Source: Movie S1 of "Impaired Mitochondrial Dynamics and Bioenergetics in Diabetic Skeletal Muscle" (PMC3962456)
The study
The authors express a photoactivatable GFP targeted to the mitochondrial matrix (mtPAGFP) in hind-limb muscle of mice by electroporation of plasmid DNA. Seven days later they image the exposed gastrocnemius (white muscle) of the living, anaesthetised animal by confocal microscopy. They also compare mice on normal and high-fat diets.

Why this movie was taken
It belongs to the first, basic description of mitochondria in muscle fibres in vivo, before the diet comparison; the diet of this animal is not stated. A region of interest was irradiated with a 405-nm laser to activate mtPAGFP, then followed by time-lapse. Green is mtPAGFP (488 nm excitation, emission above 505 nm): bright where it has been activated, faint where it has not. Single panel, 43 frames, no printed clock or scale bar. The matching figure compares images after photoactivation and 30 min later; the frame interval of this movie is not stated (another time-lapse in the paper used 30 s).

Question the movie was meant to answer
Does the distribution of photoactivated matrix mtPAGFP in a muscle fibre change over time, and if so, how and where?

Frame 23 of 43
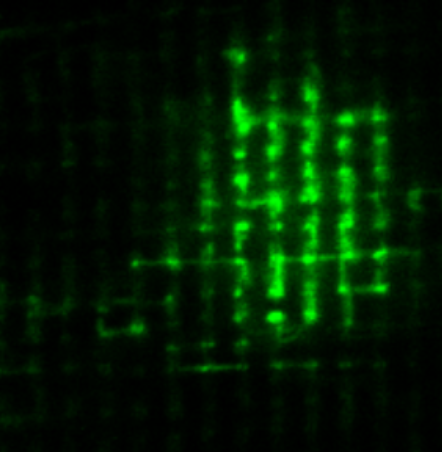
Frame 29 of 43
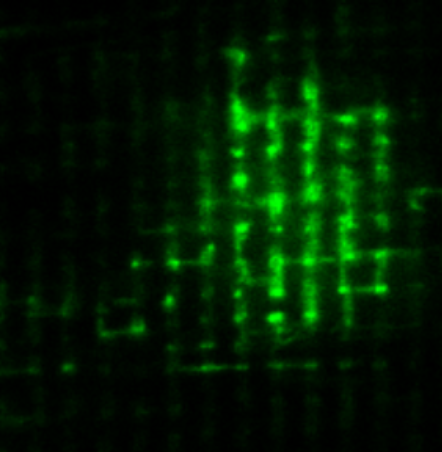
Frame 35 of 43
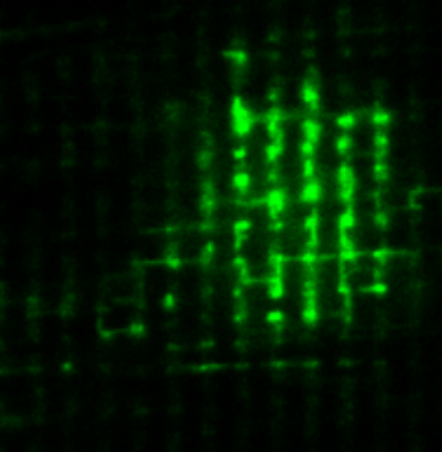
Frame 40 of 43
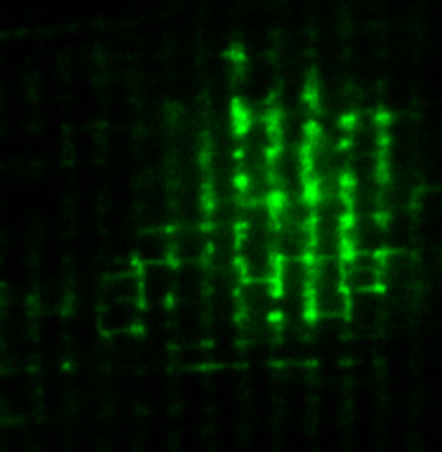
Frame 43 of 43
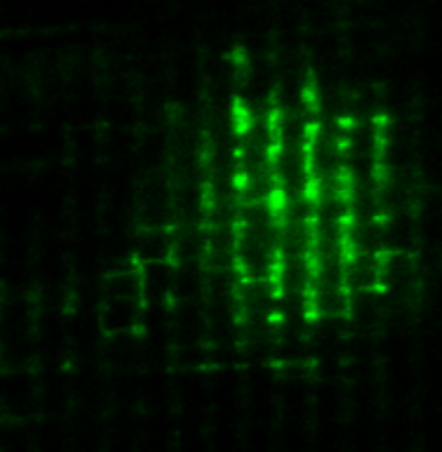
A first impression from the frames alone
Possible partner switch: an I-band element loses its outward axial link and gains an inward one to the next core row. Seen: through about frame 27 this element joins an axial link running away from the core. From about 28-29 that link is absent beside the row, the element bends, and a new angled link joins it to the second core row, strengthening through 38. The outward gap stays open. Inference: one organelle may exchange one partner for another, so local fission and fusion could be coupled at a single junction. The notes treat loss and gain as separate. Four time points are reported missing between 27 and 28, so their order is unknown.

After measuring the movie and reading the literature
A muscle mitochondrion drops one neighbour, joins another
At one junction in one living mouse muscle fibre, a mitochondrial element lost its thin bright bridge to the row outside the lit area and gained one to the next lit row inside within the same gap in the recording, but nothing shows that one change caused the other.

Muscle mitochondria sit in fixed transverse rows, joined here and there by thin axial bridges. The first reader saw one element at the edge of the lit block lose its bridge to the unlit side and gain one to the next lit row. That is in the pixels, at one junction in one fibre. The outward bridge stood 25-42 grey levels above its flanks in frames 19-27 and fell to 2 at frame 28, staying near or below zero; the inward bridge was absent in frames 1-27 (at most 7), reached 19 at frame 28 and 36-55 in frames 30-42. The image did not drift or change scale. Frame 28 is slightly soft, but the change lasts to the end and the next segment of the same axial line survives.

What remains untested comes first. Whether loss preceded gain cannot be known: Movie S2 is a crop of the same recording and shows that four images are missing between these frames, about 2.5 minutes at 30 s each, but its crop misses the junction. Depth and membrane fission or fusion cannot be judged from one plane with a matrix marker. There is no independent repeat. Loss-gain pairs on adjacent gaps are no commoner than chance (4 against 3.9 expected, P=0.55); the detector is noisy, and a stricter one missed the visible case, so its null is not counted.

The inward bridge is probably new: both rows were activated from the start, so an existing bridge in this plane should have been lit. After it appears, the two elements' brightness converges (ratio 0.59 to 0.71) while the rest of those rows does not, but the ratio had been 0.70 earlier. The outer element brightens as the outward bridge goes, as retraction would give.

Two details go against the first reader: the element's tail was already there by frames 9-12, and a faint band returns across the outer gap from about frame 36, near the detection limit.

The paper shows the start and end states in Fig 1C/D and tubules that extend, fuse and retract in Fig 2; Fig 3 shows networks filling elsewhere. It does not describe this exchange. Fission followed by fusion is established in cultured cells, and both machineries share sites there. This is one plausible example in living muscle: about 72% likely as real rewiring, 12% as a coupled partner switch.

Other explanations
1. Independent events in a busy network (0.60; leading reading). For: at threshold 18 the detector lists 58 steps with 4 loss-gain pairs on adjacent gaps within 1 frame, shuffled expectation 3.9 (P=0.55); at 12, 98 steps, 12 v 10.6 (P=0.36). Missing images also pack separate changes into one step: spots at (170,300) and (65,365) and a link at y≈289 brighten over the same period. Against: the detector includes focus chatter, so the test is weak. A stricter persistent-step detector (28-63 steps) gave 0-1 pairs, but it timed this visible loss at 25-26 and gain at 29 and so missed the known pair; its null does not count.
2. Plane change or local tilt, or two bodies overlapping at different depths (0.23). For: single plane, soft frame 28, tail may tilt in depth, late faint outer band 7 px lower could be the same outward link at another depth. Against: no xy shift, collinear segment retained, both changes last, opposite signs within 40 px.
3. Existing dark tubule merely filling with dye (0.05): both ends were lit from the start.
4. Drift, display rescaling: excluded. Omitted frames are real and limit timing.

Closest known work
Nearest opened: PMC3359327 (passages): fission followed by fusion ('run and kiss', Fi-Fu) is the most frequent paired pattern in HeLa (0.41) and MEF cells; their Monte-Carlo value is similar (0.47). Same: a mitochondrion loses then gains a connection. Differs: cultured cells, 15 s sampling, many events. Left as new here: one example in a fixed sarcomere lattice in living adult muscle, with order unknown.
PMC3962456 (source, opened): same fibre; tubules extend, fuse, retract; no partner exchange described.
PMC9725753 (passages): fission and fusion machineries co-localise at ER-contact nodes in U-2 OS/HeLa cells, where tip-to-middle fusion occurs; a possible mechanism, not tested here.
PMC10052876 (passages): SLC25A46 marks fusion and fission sites and branch points in fibroblasts.
PMC3855744 (passages): mt-PAGFP spread in isolated mouse FDB fibres; no single-junction exchange in passages read.
PMC6513570 (passages): nanotunnels in fixed human muscle; static.
PMC3486901 (abstract opening only, not opened): tip-to-tip and tip-to-side reactions as network rules.
PMC4003250 and PMC2771091: could not be opened; known here from the reference list in a check.

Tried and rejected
Drift and rescaling as cause: rejected. Global focus change as sole cause: disfavoured. Event order from S2: its crop misses the junction. Excess of loss-gain pairs over shuffled times: none, weak test. Stricter detector: failed its positive control, so not counted. Content mixing from intensity ratios: right direction after the link, but within the earlier range. New bending of the element: rejected. Independent repeat in S2: not independent, no simultaneous swap.

